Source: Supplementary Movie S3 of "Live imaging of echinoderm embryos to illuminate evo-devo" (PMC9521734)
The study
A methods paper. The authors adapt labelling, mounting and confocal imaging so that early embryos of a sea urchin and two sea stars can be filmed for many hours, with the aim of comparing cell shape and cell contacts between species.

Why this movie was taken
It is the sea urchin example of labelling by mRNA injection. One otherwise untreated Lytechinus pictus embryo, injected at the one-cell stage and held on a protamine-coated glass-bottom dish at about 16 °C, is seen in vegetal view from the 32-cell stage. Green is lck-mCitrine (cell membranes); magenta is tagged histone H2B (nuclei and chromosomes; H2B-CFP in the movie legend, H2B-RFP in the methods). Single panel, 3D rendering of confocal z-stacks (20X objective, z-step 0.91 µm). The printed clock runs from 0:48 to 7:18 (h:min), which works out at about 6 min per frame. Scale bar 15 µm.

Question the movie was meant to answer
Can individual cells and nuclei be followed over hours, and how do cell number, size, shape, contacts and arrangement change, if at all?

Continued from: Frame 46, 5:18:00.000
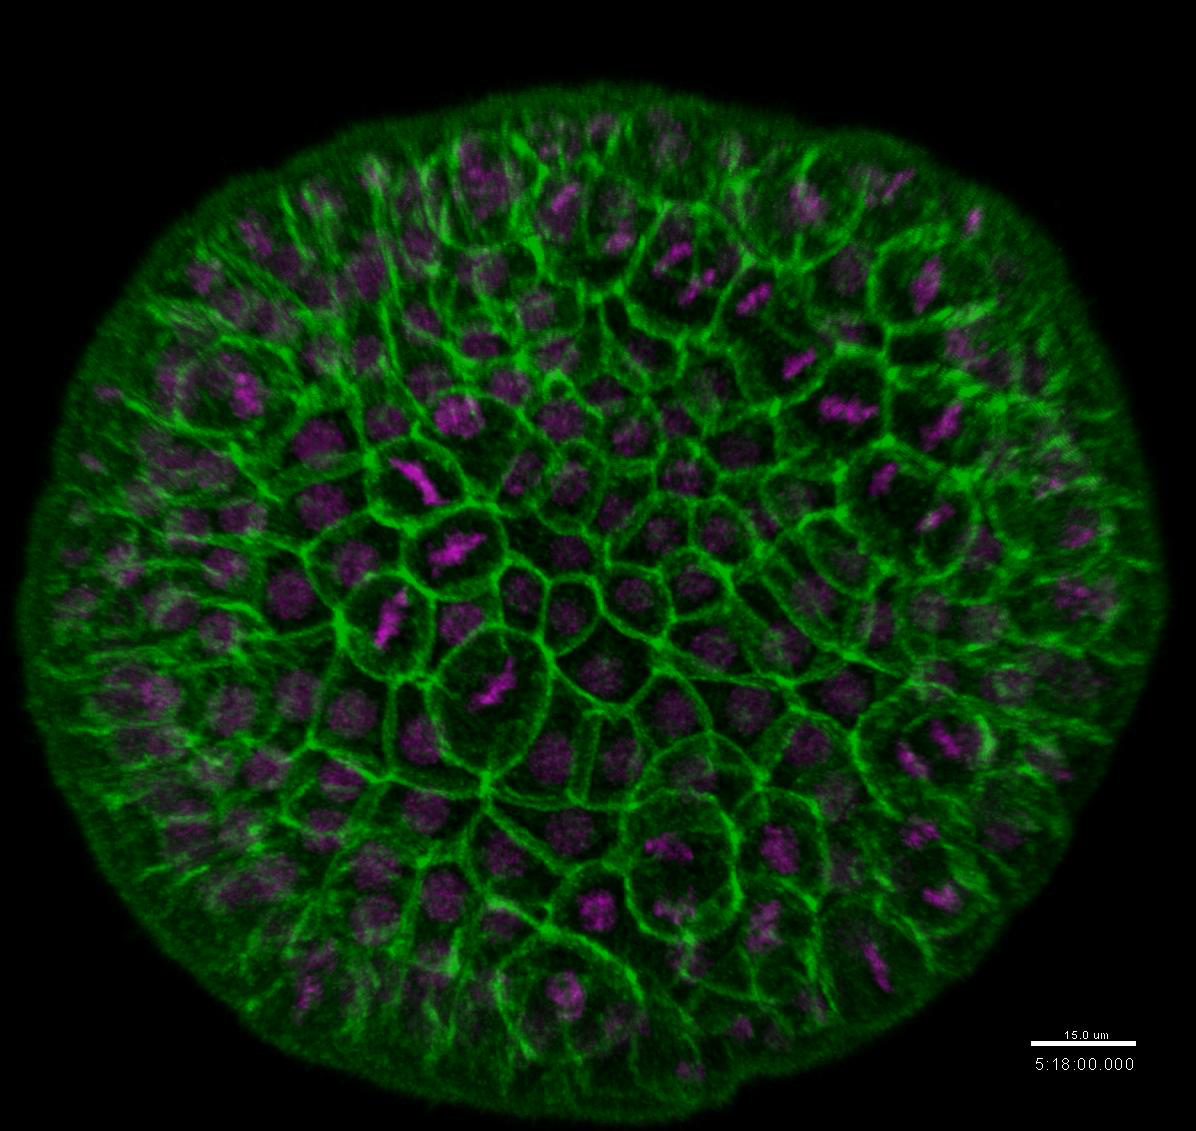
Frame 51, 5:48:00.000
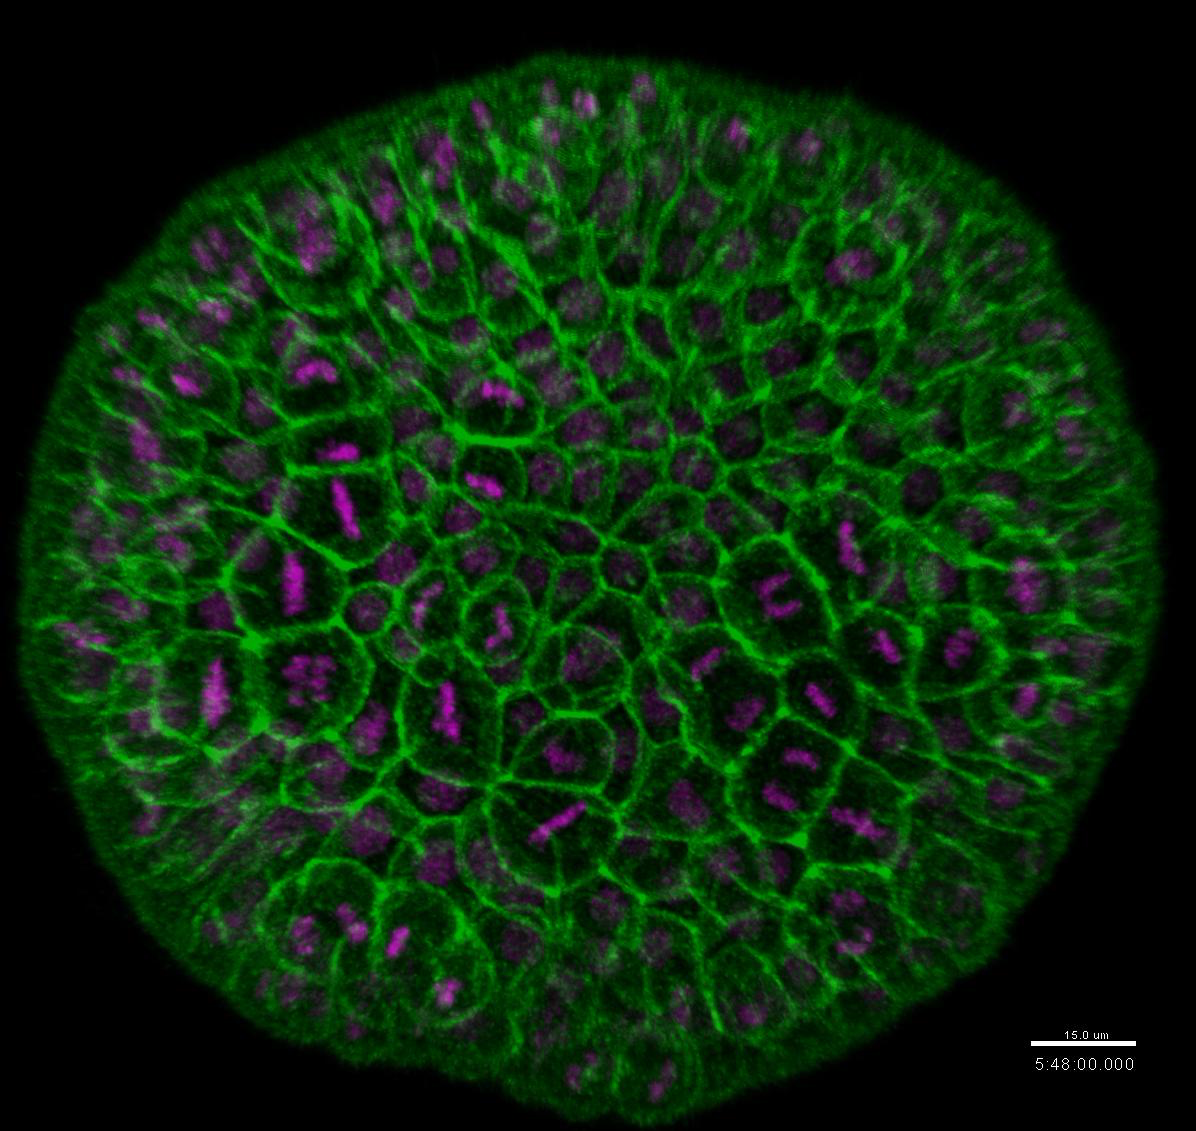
The embryo is partway through this cleavage round, in a patchwork with neighbouring sectors entering mitosis in turn. The flank in metaphase and anaphase at 5:18 was largely back in interphase by 5:36 and is now a field of small cells with diffuse H2B. Cells between the vegetal centre and the next flank did the reverse: interphase at 5:24, condensing by 5:36, in metaphase at 5:42, and several now in anaphase. A late group opposite has also reached metaphase. If these cells last divided by about 4:36, their interval exceeds 70 minutes, so cycles are still lengthening.

Mitosis itself stays quick: a cell with condensed chromosomes at 5:36 reached anaphase by 5:48. Longer interphase therefore probably explains most of the slowing.

The last undivided small micromere condensed at 5:24 and segregated its chromosomes at 5:42, so each of the four has now divided once, giving eight, the number known for this lineage (PMC4621380). Descendants of the last late large micromere divided beside it from 5:24, the fourth in anaphase now.

Mitotic cells swell to about twice their neighbours' apical width, then leave narrower daughters, and the sheet stays continuous. Most readable spindles still lie within its plane.

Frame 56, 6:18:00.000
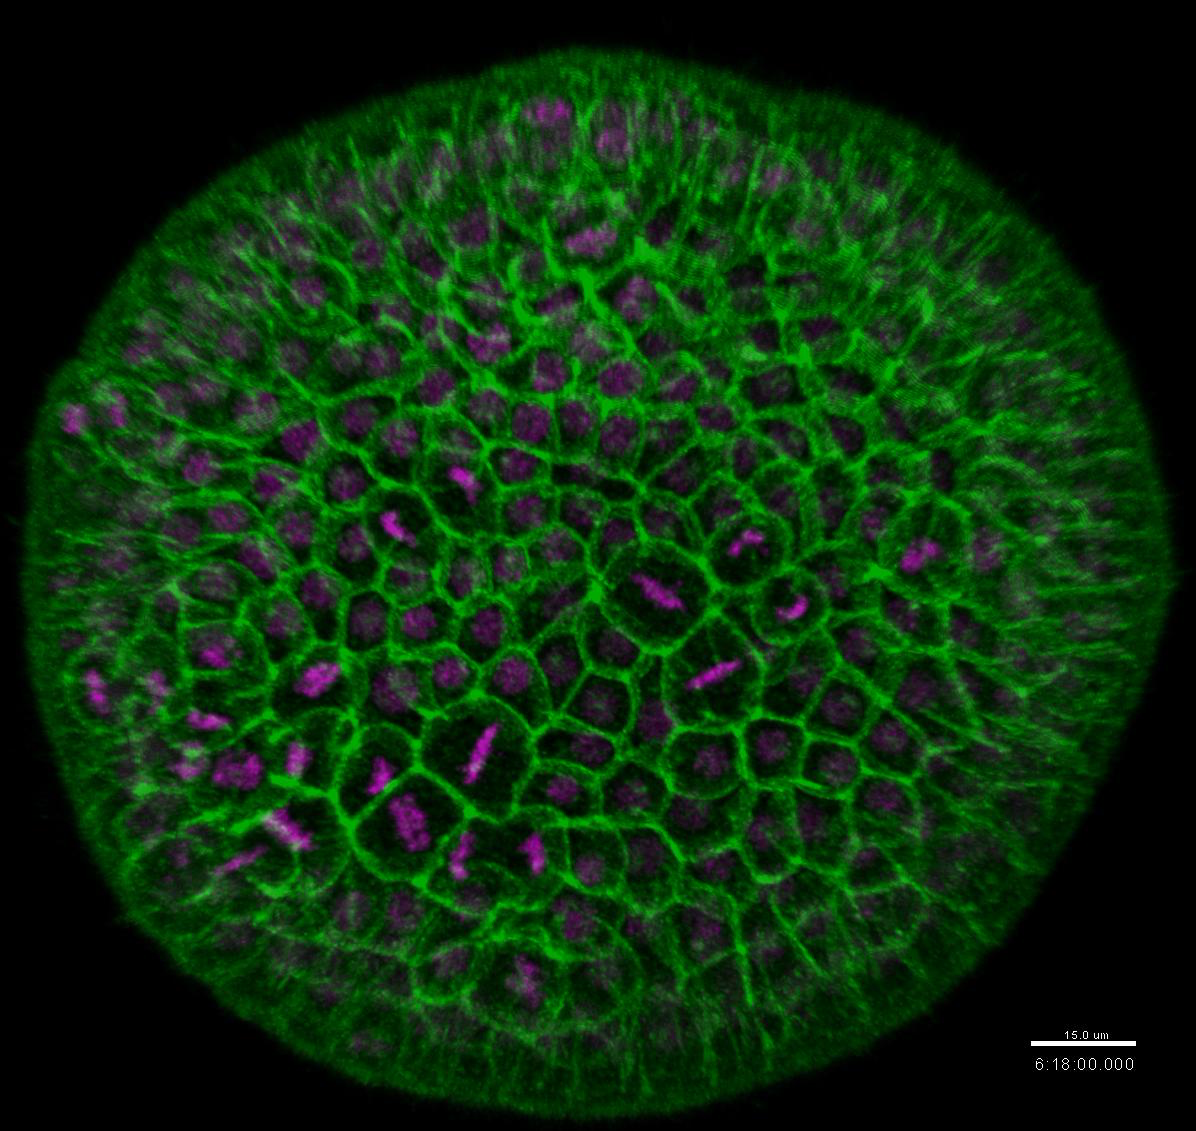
The embryo is completing this cleavage round, and more of the vegetal sheet is now in interphase together. The flank opposite the late sector went from metaphase and anaphase at 5:48 to small cells with diffuse H2B by about 6:06. Mitosis persists mainly in the late sector, where cells have been dividing since about 6:00, and in a few stragglers near the centre, so entry remains local rather than embryo-wide.

Chromosome segregation stays fast. A straggler still at metaphase at 6:12 has become two small cells with crescent-shaped chromatin by 6:18, while its neighbour went from loosely gathered chromosomes to a clear plate. This again points to interphase as the part that is lengthening.

The new daughters already have a membrane between them and both stay in the sheet. With fewer rounded cells, the outline is nearly circular, and lateral borders at the margin look fine and closely spaced, consistent with a narrow-celled blastula epithelium. I see no ingression, and central lineages remain uncertain.

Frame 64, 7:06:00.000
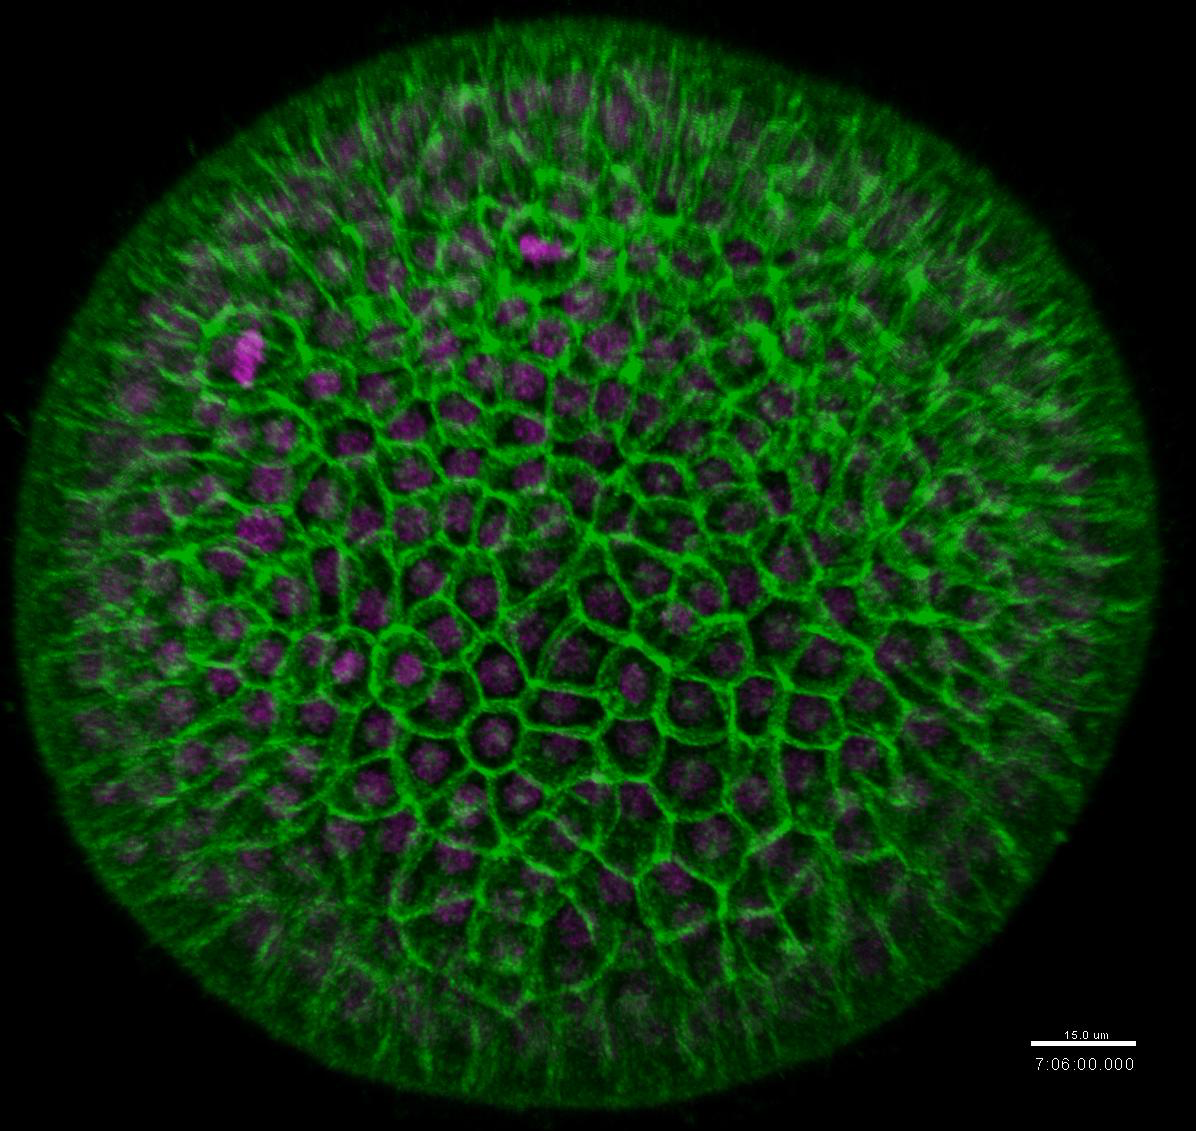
The embryo has moved almost entirely into interphase, with division now reduced to isolated cells. The late sector passed through metaphase and anaphase by about 6:36 and was largely interphase by 6:42. Small groups on two other flanks divided around 6:24–6:42, and after that only scattered cells entered mitosis. Two clear metaphase cells remain. Sectors that divided by about 5:48 show no new wave more than 75 minutes later, so the cycle is still lengthening, probably through longer gap phases. With so few plates, sector-wide synchrony has faded too.

Mitosis itself remains short: two cells near the vegetal centre had condensed chromosomes at 6:42, plates at 6:48 and separated chromatin by 6:54. Their daughters are already back among small cells, some with nuclei still compact.

As rounded cells disappear, the surface becomes a smooth polygonal mosaic and the outline evens out. Long, closely spaced lateral membranes at the margin fit a columnar blastula wall, probably held by junctions and the hyaline layer. Since about 6:30, faint membrane-labelled hairs have begun to project from the outer surface, probably growing cilia, though no ciliary marker is present. I see no ingression, and I cannot single out the micromere lineages by size or timing.

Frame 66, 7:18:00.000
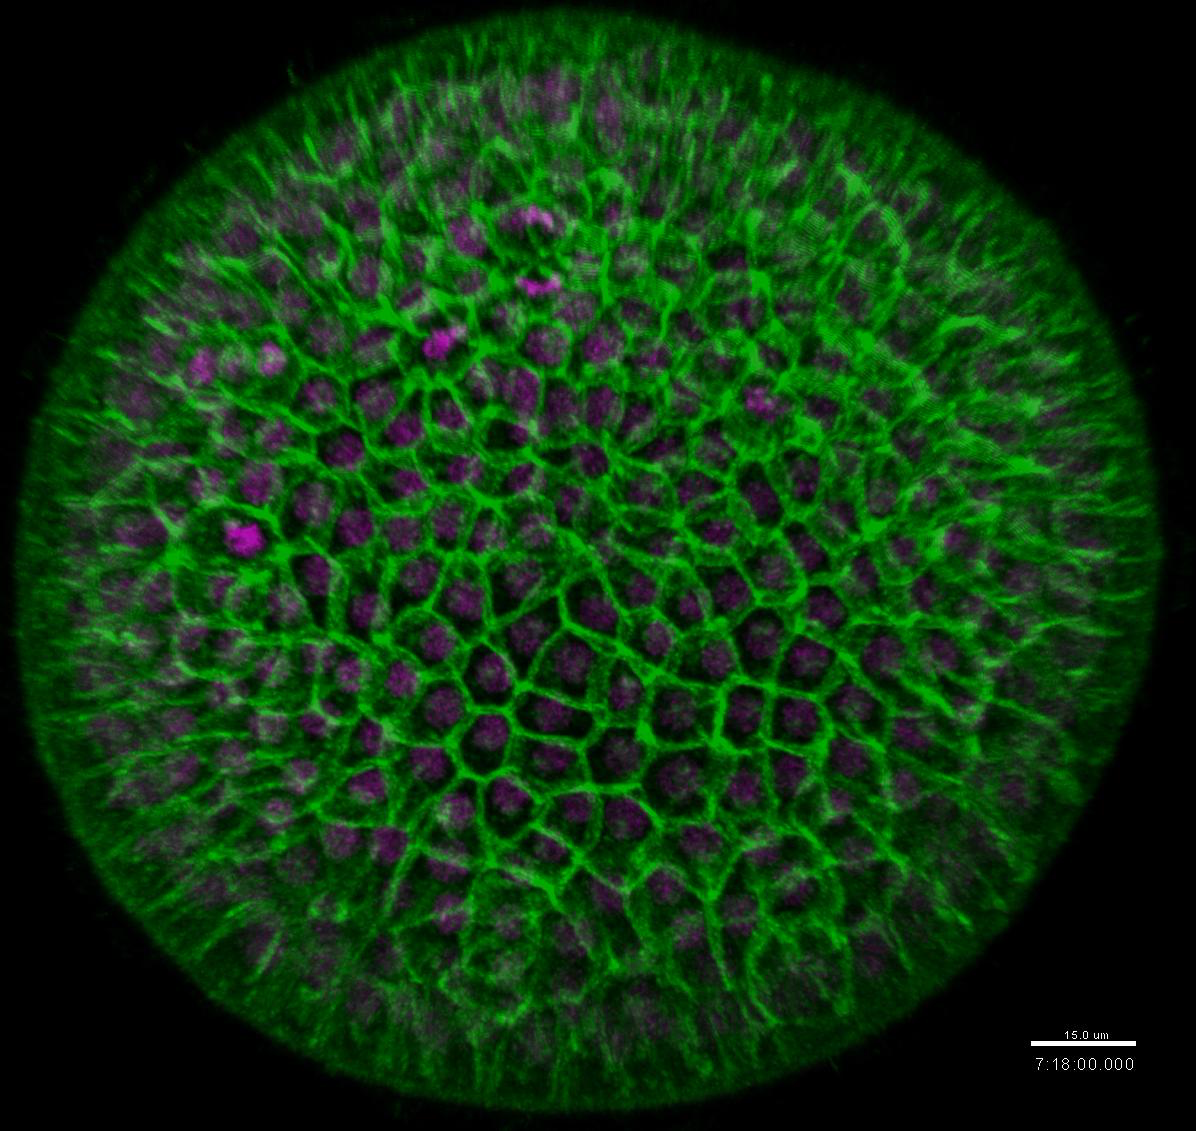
The embryo is still dividing, but now cell by cell: nearly every vegetal cell stays in interphase while a few enter mitosis independently. The two cells at metaphase at 7:06 did not stay in step. One was in anaphase at 7:12 and has two compact daughter nuclei by 7:18; the other held its plate through 7:12 and is only now in anaphase. A third, whose chromatin was already denser at 7:06, has rounded around tightly packed chromosomes, and two more cells show newly condensed H2B. The slowing is therefore a long, variable interphase rather than arrest, with mitosis still taking minutes.

Both separating pairs stay side by side in the sheet, and nearby interphase cells keep their polygonal contacts, so the wall remains one layer. The faint hairs on its outer surface are more abundant than at 7:06, consistent with spreading ciliation.

For the movie's question, cells and nuclei are readable for hours, and cell number rises as cells shrink into a blastula epithelium. The small and most large micromere lineages can be followed to about 5:48; after that I lose individual lineages. No ingression appears before the movie ends.

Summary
The embryo subdivides the egg's cytoplasm with little growth, and its cell-cycle timing and contacts turn those divisions into an epithelium. At 0:48 the 32-cell stage showed small micromeres, large micromeres and macromere daughters already differing in size. Macromere descendants divided at about 1:12, 2:00 and 2:54. Large micromeres took about 65–90 minutes per cycle at first, later 80 minutes to over two hours; the four small micromeres divided once each, at about 3:00, 4:36, 5:00 and 5:42. From about 3:48 synchrony loosened, then became local: at 5:18 some sectors were in metaphase or anaphase beside interphase neighbours. By 7:18 only scattered cells divided. Mitosis stayed short, so interphase lengthened, probably through gap phases and later Cdk1 activation.

Cells rounded in mitosis, then returned to polygonal packing, and most readable spindles lay within the sheet, keeping it one layer. The outline grew lobed with each early mitotic wave, less each time, and became a smooth, narrow-celled blastula wall by 7:18, probably held by junctions and the hyaline layer. Faint hairs, probably cilia, appeared on its outer surface from about 6:30. No ingression was visible.

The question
Largely yes, for hours. Cells and nuclei stay readable for 6.5 hours. Frame by frame, I could follow the small micromeres and at least fifteen of sixteen large-micromere descendants through their divisions up to about 5:48, then lost them as cells shrank and the sheet moved; 3D tracking might do better, but the movie alone does not prove it.

The changes are clear on the vegetal side. Between 0:48 and 7:18, cell number rises from about 16 prominent cells to more than 200 visible ones. Typical widths fall from about 40 µm in macromere daughters to 8–10 µm, and nuclei from roughly 11 to 5 µm. At 2:36 contacts are already polygonal; 5:18 and 6:18 show rounding and division within the sheet; 7:18 shows the packed mosaic. Whole-embryo counts cannot be read from this view.

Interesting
First, the four small micromeres reached the expected eight cells (PMC4621380), but spread that one division over about 160 minutes. Their clocks are less equal than their shared origin suggests. I am confident of the four events, but not that such spread is typical; nuclear tracking and a small-micromere marker in many embryos would test it.

Second, lateness is inherited and grows. Large micromeres that lagged by about 18 minutes at 1:42 had descendants lagging by about 30 minutes near 3:00 and by roughly an hour or more at 4:54–5:48. Likewise one flank of macromere descendants was last in each round, from about six minutes late at 3:00 to nearly an hour after 6:00. Inherited cytoplasm or cell volume could set the clock, though local conditions on that flank could too. The large-micromere pattern is tracked; the later flank pattern is by position. Volume-resolved lineage trees, or isolated sister blastomeres, would separate these causes.

Third, the embryo's outline widened from about 133 to 162 µm while cells shrank, mostly in steps at the 2:00 and 2:54 mitotic waves, each followed by slight contraction, then slowly. Rounding cells pushing one another outward could drive the steps, with an inflating blastocoel or flattening on the dish holding the gain. The widening is clear, its cause uncertain. Side views, volume measurements and unattached embryos would distinguish them.

